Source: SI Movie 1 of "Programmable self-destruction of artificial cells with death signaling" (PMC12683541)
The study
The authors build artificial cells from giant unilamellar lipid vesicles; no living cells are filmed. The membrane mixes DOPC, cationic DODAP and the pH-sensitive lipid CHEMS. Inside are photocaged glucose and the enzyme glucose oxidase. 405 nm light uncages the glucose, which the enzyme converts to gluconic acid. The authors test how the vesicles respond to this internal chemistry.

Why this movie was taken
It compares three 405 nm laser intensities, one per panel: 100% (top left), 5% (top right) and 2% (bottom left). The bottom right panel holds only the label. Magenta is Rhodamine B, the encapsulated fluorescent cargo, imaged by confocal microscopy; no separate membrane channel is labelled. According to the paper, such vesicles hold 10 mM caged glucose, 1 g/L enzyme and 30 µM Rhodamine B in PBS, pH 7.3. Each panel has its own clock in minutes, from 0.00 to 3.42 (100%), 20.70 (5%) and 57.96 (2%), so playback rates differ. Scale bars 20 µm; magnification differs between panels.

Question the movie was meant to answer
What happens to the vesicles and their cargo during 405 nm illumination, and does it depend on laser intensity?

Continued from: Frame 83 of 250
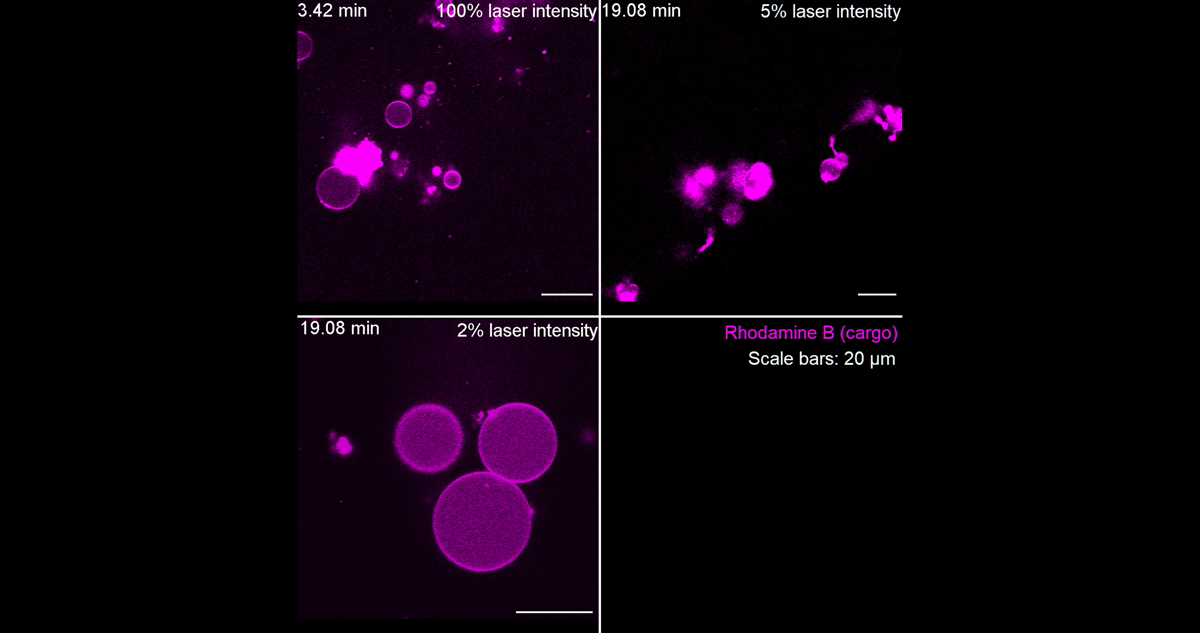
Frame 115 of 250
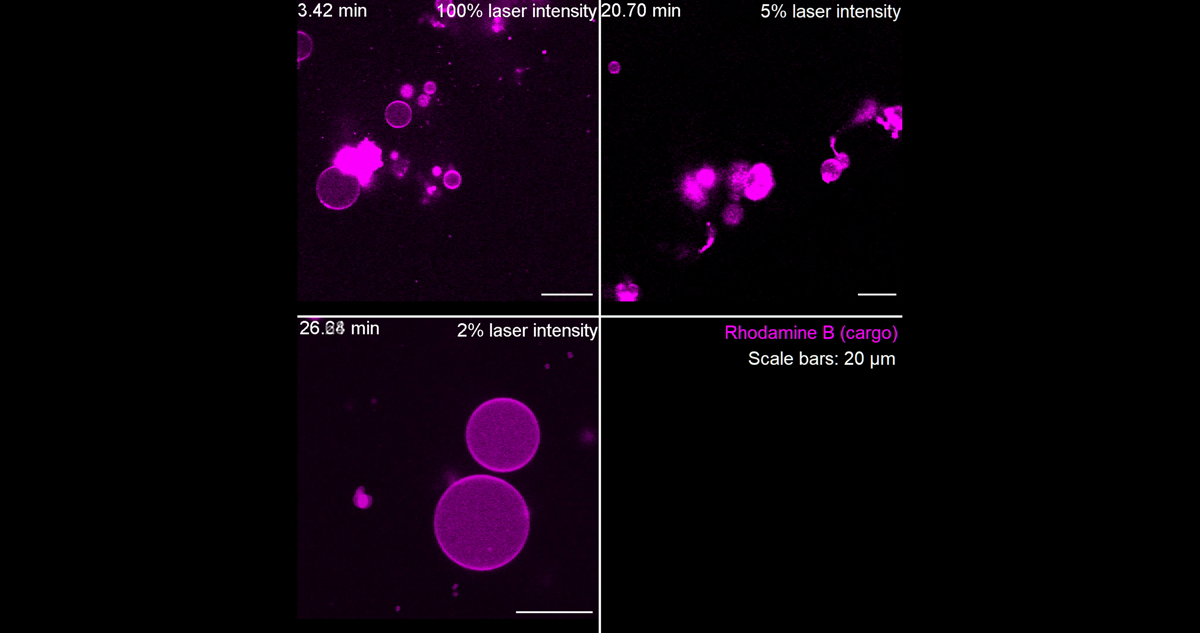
A second artificial cell at 2% has now burst: the left-hand vesicle, about 18 µm across when last in sharp focus, is lost between about 23.0 and 24.1 min. Its lumen stays filled beforehand, and a faint transient haze follows in the medium, consistent with Rhodamine B escaping through a sudden rupture. The earlier drop in its apparent width, with a blurred rim, is probably a focus shift. The dose, about 0.46–0.48 min at full power, again fits cumulative photochemistry.

The two survivors keep their dye but lose their contact by 25–26 min. Bright lipid at that junction resolves into a small vesicle that slides around the larger cell, then disappears from view. Changing surface charge could weaken adhesion, but flow or recoil from the nearby rupture could also separate them. The upper cell narrows by about 7% after detaching, probably because it moves relative to the focal plane, though volume loss is possible.

The 5% recording ends at 20.70 min without further rupture; a small vesicle drifts in.

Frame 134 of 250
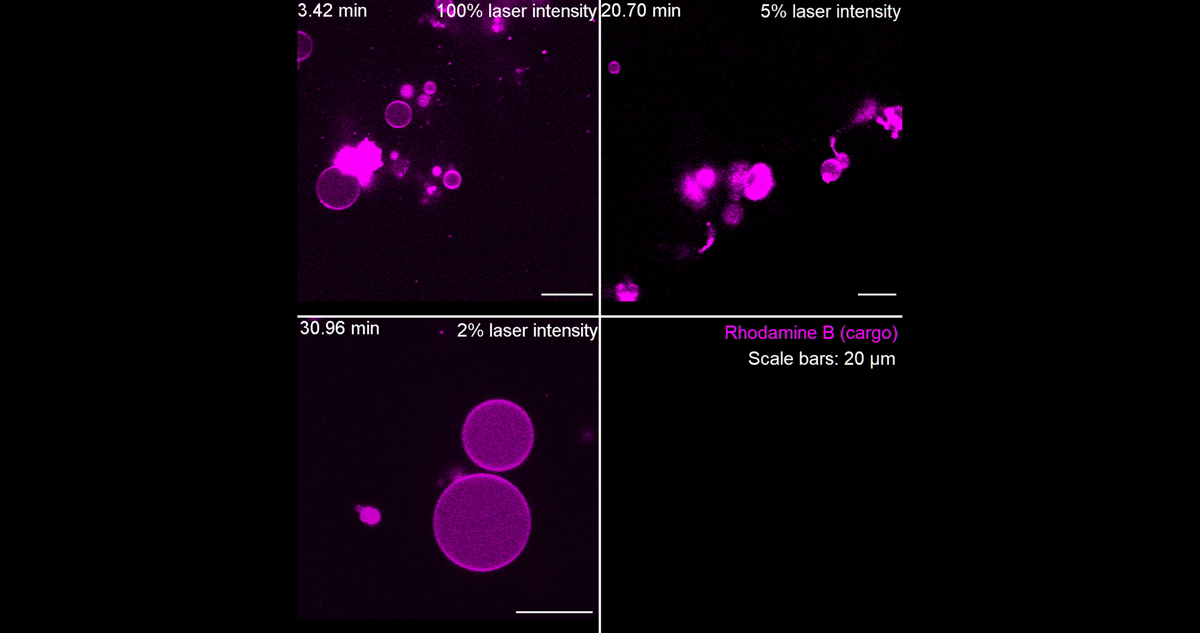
The two remaining artificial cells at 2% stay below their rupture limit from 26.6 to 30.96 min, with their lumens evenly filled with Rhodamine B. No progressive dimming is visible, so acid or other photoproducts are probably still building up behind bilayers that hold this dye. At about 0.62 min full-power equivalent, they have outlasted the first burster at 5% (about 0.52 min) but not the later ones, so variation in loading or composition could explain their survival.

The upper cell narrows by about 4%, mostly after 29.5 min, while the lower one widens by about 2%. A shift relative to the focal plane fits these opposite changes, though slight volume loss from the upper cell remains possible.

Mobile bright specks appear within the lower cell's outline, then leave the plane, suggesting small internal vesicles or lipid particles. A blurred lipid patch persists beside the junction, so the sliding vesicle noted earlier may have gone out of focus rather than detached.

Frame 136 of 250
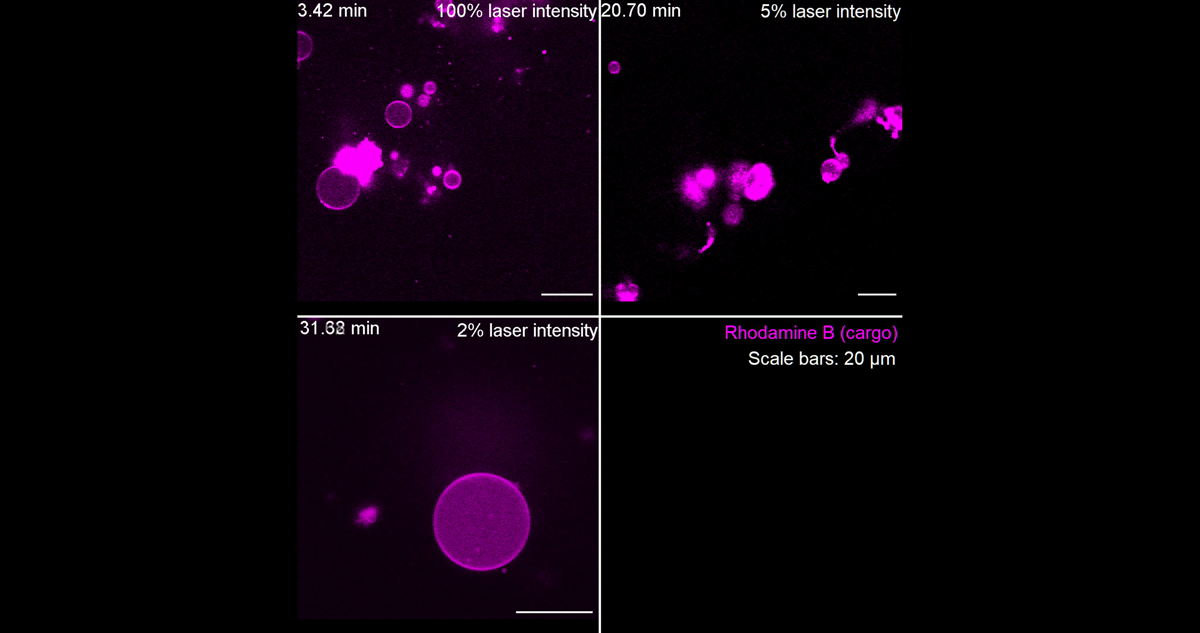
The upper of the two remaining 2% artificial cells, about 18 µm across, ruptures between 30.96 and 31.32 min. Its lumen stays filled and its size steady until the last intact image, and the half-dimmed stage is overlap of successive recordings. A broad, faint Rhodamine B haze then surrounds the place where it sat, reaching well beyond its outline, so the cargo escapes suddenly through a failing membrane rather than by slow leakage. The lower cell's section does not change, so a shift of the focal plane does not explain the loss. Visible swelling is absent, although a bilayer can reach lysis tension with only a few percent area stretch, so osmotic stress remains possible beside acid-weakened packing and photo-oxidation.

The lower cell, about 26 µm, keeps its place, size and dye, so neither the rupture nor the released contents break it at once. It gains a small bump on its rim, perhaps lipid from the burst cell, while the blurred patch at the junction dims sharply.

The dose, about 0.62 min at full power, matches the middle of the 5% bursting period. The largest cell burst first at 5% but survives longest here, so size alone does not set the order.

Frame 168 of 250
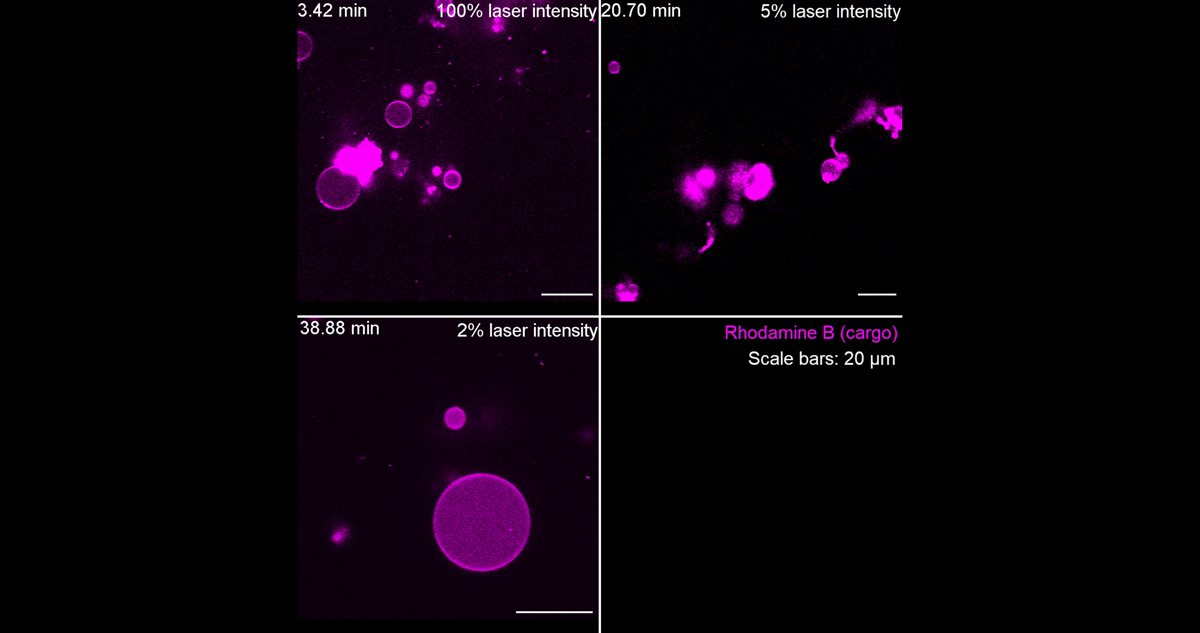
The last large artificial cell at 2% stays below its rupture limit from about 31.3 to 38.88 min. It remains round, about 26 µm across and evenly filled with Rhodamine B, so its bilayer shows neither measurable stretch nor sustained leakage of this dye. Acid and other photoproducts are probably still accumulating. At about 0.78 min full-power equivalent, it has outlasted the three large 5% vesicles (0.52–0.68 min) but not that dose's last bursters or the 1.44 min burst at 100%.

The burst neighbour's haze widens as it fades, over roughly 1–2 min, as released cargo would. A free small dye should spread farther within seconds, so part of the signal may travel on slower membrane fragments. The survivor's rim bump is gone too, so any lipid attachment was brief. Bright specks keep changing position within its lumen, favouring mobile internal vesicles or particles.

A dye-filled vesicle about 6 µm across appears above it between 36.36 and about 36.7 min and persists, with a fainter blur beside it and a brighter junction patch. These appear together without any change in the large cell's section, so a tethered group of vesicles and lipid may have turned into focus, though a resealed fragment remains possible.

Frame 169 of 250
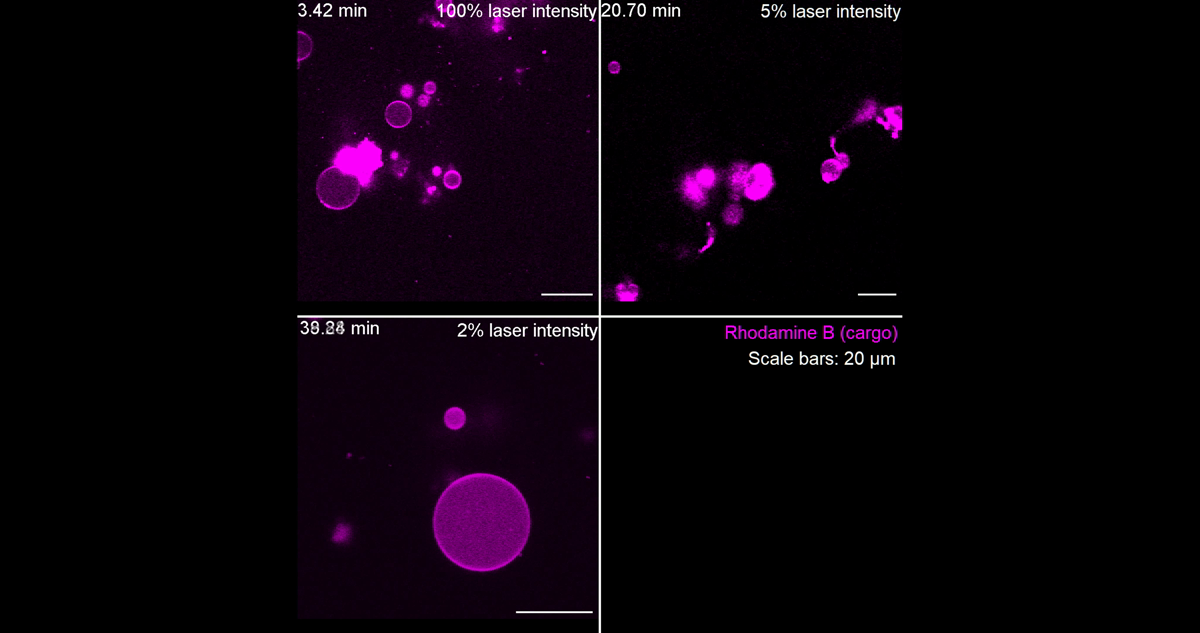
The last large artificial cell at 2% shows no response over this single interval, from 38.88 to about 39.24 min. It keeps its roughly 25 µm width, round outline and even Rhodamine B filling, so its bilayer is still sealed to this dye at about 0.78 min full-power equivalent. Any acid or photoproducts building up inside have not yet opened a pore.

The 6 µm vesicle above it also stays put and keeps its dye. Its lumen looks brighter than the large cell's, which could reflect uneven loading, or membrane-bound dye contributing more to the optical section of a small vesicle.

A tiny speck now sits on the large cell's lower rim, and the bright speck inside its lumen fades. Both are seen in an overlap of two successive images, so they probably reflect drifting lipid particles rather than budding or membrane failure.

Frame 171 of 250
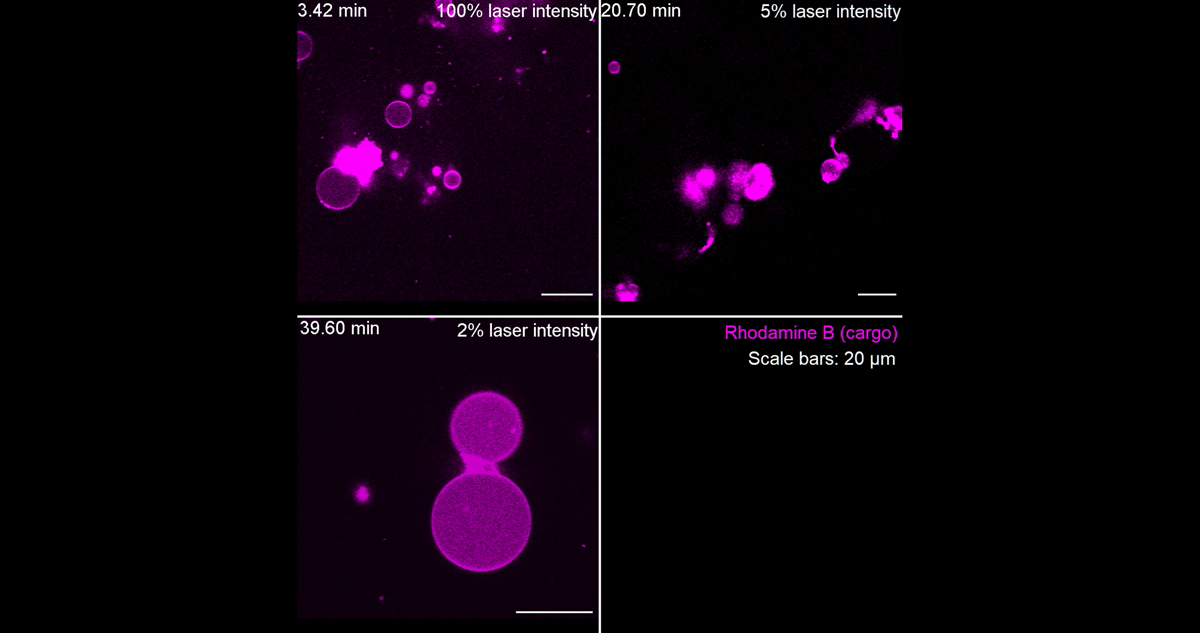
The last large artificial cell at 2% remains sealed, but by 39.60 min it has a dye-filled partner about 19 µm across, joined by a bright wedge. This is probably a vesicle brought into the optical section, mainly by a shift of the focal plane: in the same interval the large cell widens slightly, from 26.0 to 26.7 µm, its lumen brightens by about 13%, and a fixed, blurred particle near the field's edge dims by almost half. A faint blur already lay where the partner now sits. Growth cannot explain it: expanding the vanished 6 µm vesicle would take about ten times its membrane and thirty times its volume within one interval. Nor did it split from the large cell, which does not shrink.

The wedge, brighter than either lumen, is probably dye-binding lipid or small vesicles trapped at an adhesion site; it does not show that the lumens are connected.

The partner's size and position resemble those of the cell that burst near 31 min. That cell's loss, however, left a haze that widened and faded as after the other ruptures, while the focal plane held. The rupture therefore probably stands, and the partner is more likely a different vesicle that had lain outside the plane. The large cell has now survived about 0.79 min full-power equivalent.

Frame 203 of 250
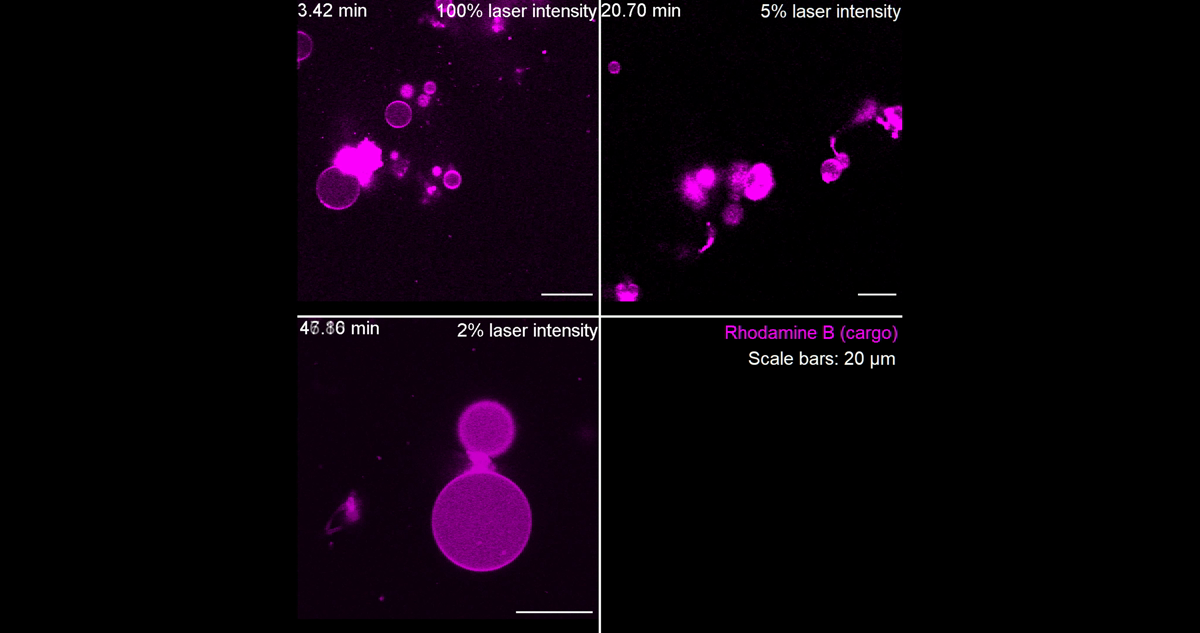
Both remaining artificial cells at 2% stay sealed to Rhodamine B through about 47 min. The lower cell remains round, about 26 µm across and evenly filled, so any acid and photoproducts have still not opened a pore that releases this dye. At about 0.94 min full-power equivalent, the pair has outlasted every burst seen at 5%, but not the latest at 100% (1.44 min).

The upper cell's visible section drops abruptly from about 19 µm near 44 min, then varies before reaching about 15 µm with a blurred rim. Real shrinkage would require losing roughly half its volume, yet its lumen neither dims nor clearly brightens. The lower cell's section does not change meanwhile, so the upper cell itself has probably moved through the focal plane while staying tethered by the narrowed lipid wedge.

A nearby lipid body fades, returns and displays a flexible, looping tail, probably a membrane tubule or bilayer strand drifting into focus; its growth from the body is not established.

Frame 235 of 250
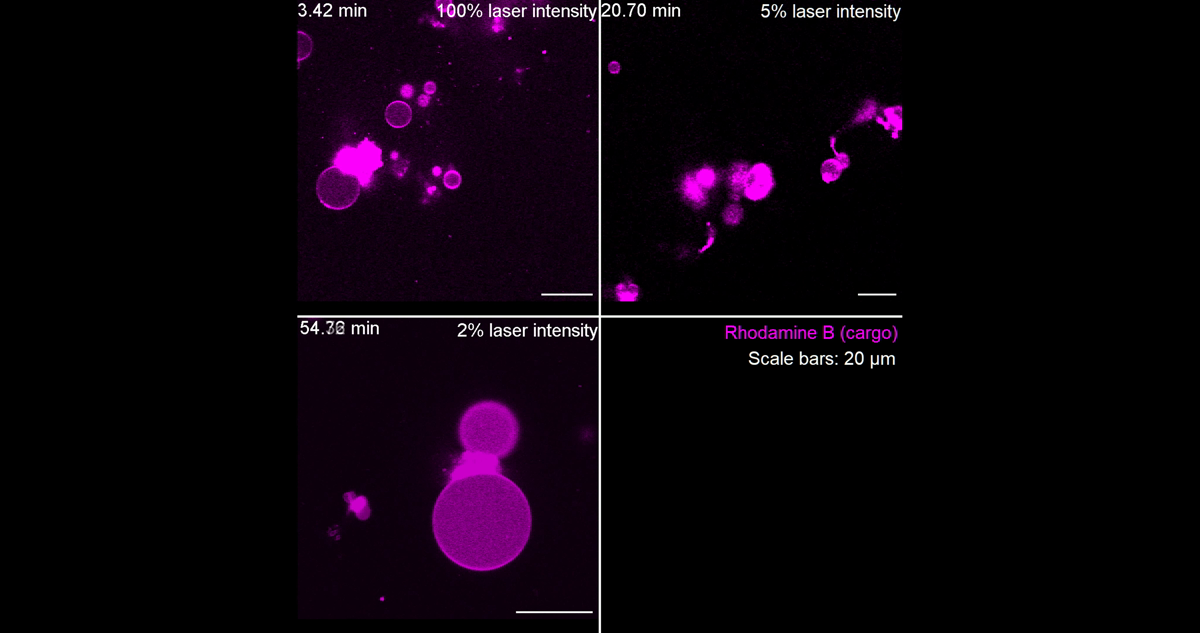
The two remaining 2% artificial cells still hold their Rhodamine B at about 54.5 min. The lower one stays round and about 26 µm wide, and the upper one's blurred section only fluctuates around 15 µm. At about 1.09 min full-power equivalent, their bilayers tolerate a dose that broke most large vesicles at the higher intensities, perhaps because acid production has run out of substrate or oxygen, or because loading was low.

The lipid at their junction changes most. It stays narrow until about 50 min, then roughly doubles in width to about 13 µm and spreads over the lower cell's shoulder. Captured debris, rotation of an aggregate into focus, or modest transfer of membrane from the cells could explain this; a 1% area loss would narrow the lower cell by only about 0.1 µm, too little to detect.

The nearby lipid body's loop appears as a single strand by 48 min. By about 54.5 min the body is compact and lobed, with a faint cluster of tiny rings near the strand's former tip. The strand may have broken into small vesicles, or simply left focus.

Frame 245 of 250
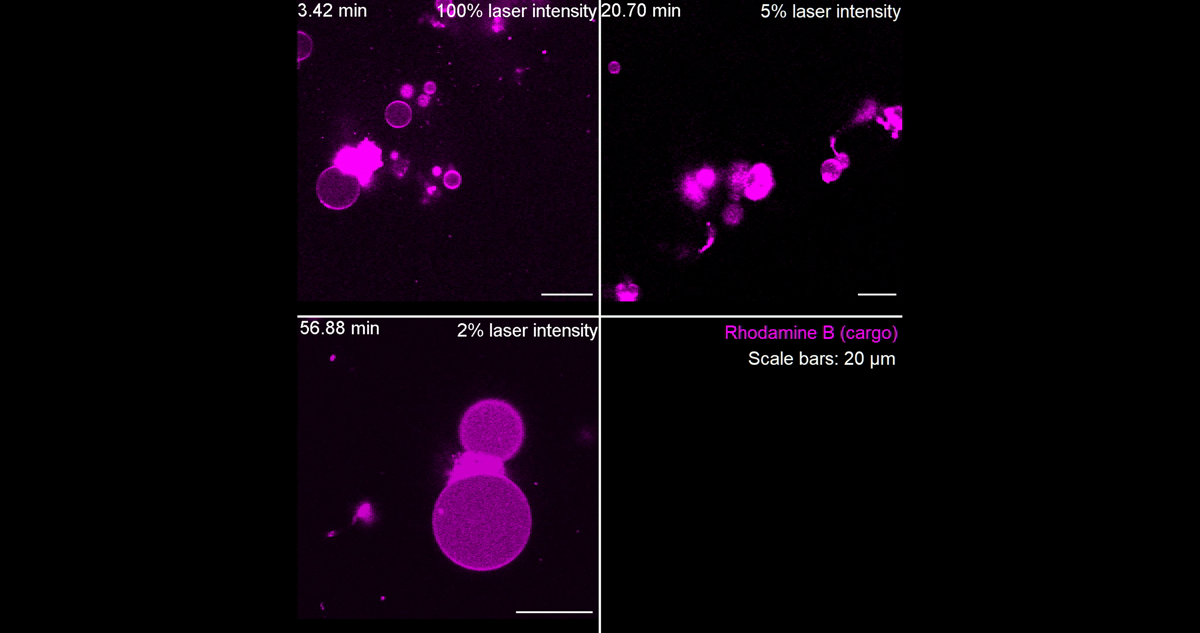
The two remaining 2% artificial cells stay sealed to Rhodamine B through 56.88 min, about 1.14 min full-power equivalent, so any acid and photoproducts have still not opened a dye-releasing pore. The lower cell keeps its roughly 26 µm width and even filling, while bright specks change position within its outline, as mobile internal vesicles or particles would.

The upper cell's section widens from about 15.5 to 17 µm, mostly by 55.5 min, as its rim sharpens. True swelling of that size would need roughly 15–20% more membrane area, far beyond the few percent a taut bilayer usually tolerates, so the cell has more probably moved toward its equator in the focal plane. The lipid at the junction broadens only slightly and still holds the pair together.

The strand on the nearby lipid body is visible again as a continuous thread by about 55.4 min, then shows only in part. It therefore probably left focus earlier rather than breaking into vesicles, one of the options I raised.

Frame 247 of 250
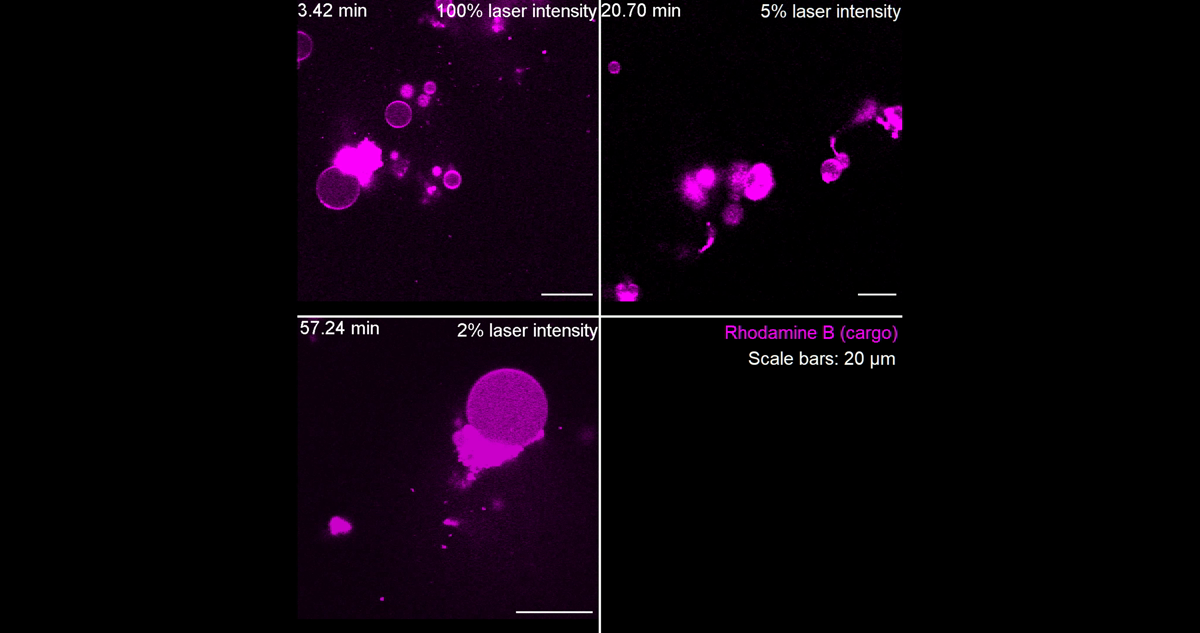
The last large artificial cell at 2%, about 26 µm across, finally ruptures between 56.88 and 57.24 min. It keeps its size and Rhodamine B until the last intact image; then only specks, some probably its former internal particles, and a faint haze of escaping dye remain where it sat. Its bilayer probably recoiled into the adhesive lipid junction, which is now a larger, lobed clump on the surviving neighbour.

The neighbour moves about 8 µm away from the rupture and the nearby lipid body about 7 µm in another direction, while a distant speck stays put. This favours outflow or recoil over stage drift. The neighbour still holds its dye, and its widening from 17 to 21 µm is probably a focus shift.

At about 1.14 min full-power equivalent, this burst lies within the 100% bursting period. My suggestion that these cells tolerated the dose now looks wrong for this one: failure was delayed, so photoproducts may have kept accumulating, though osmotic or photo-oxidative damage remains possible.

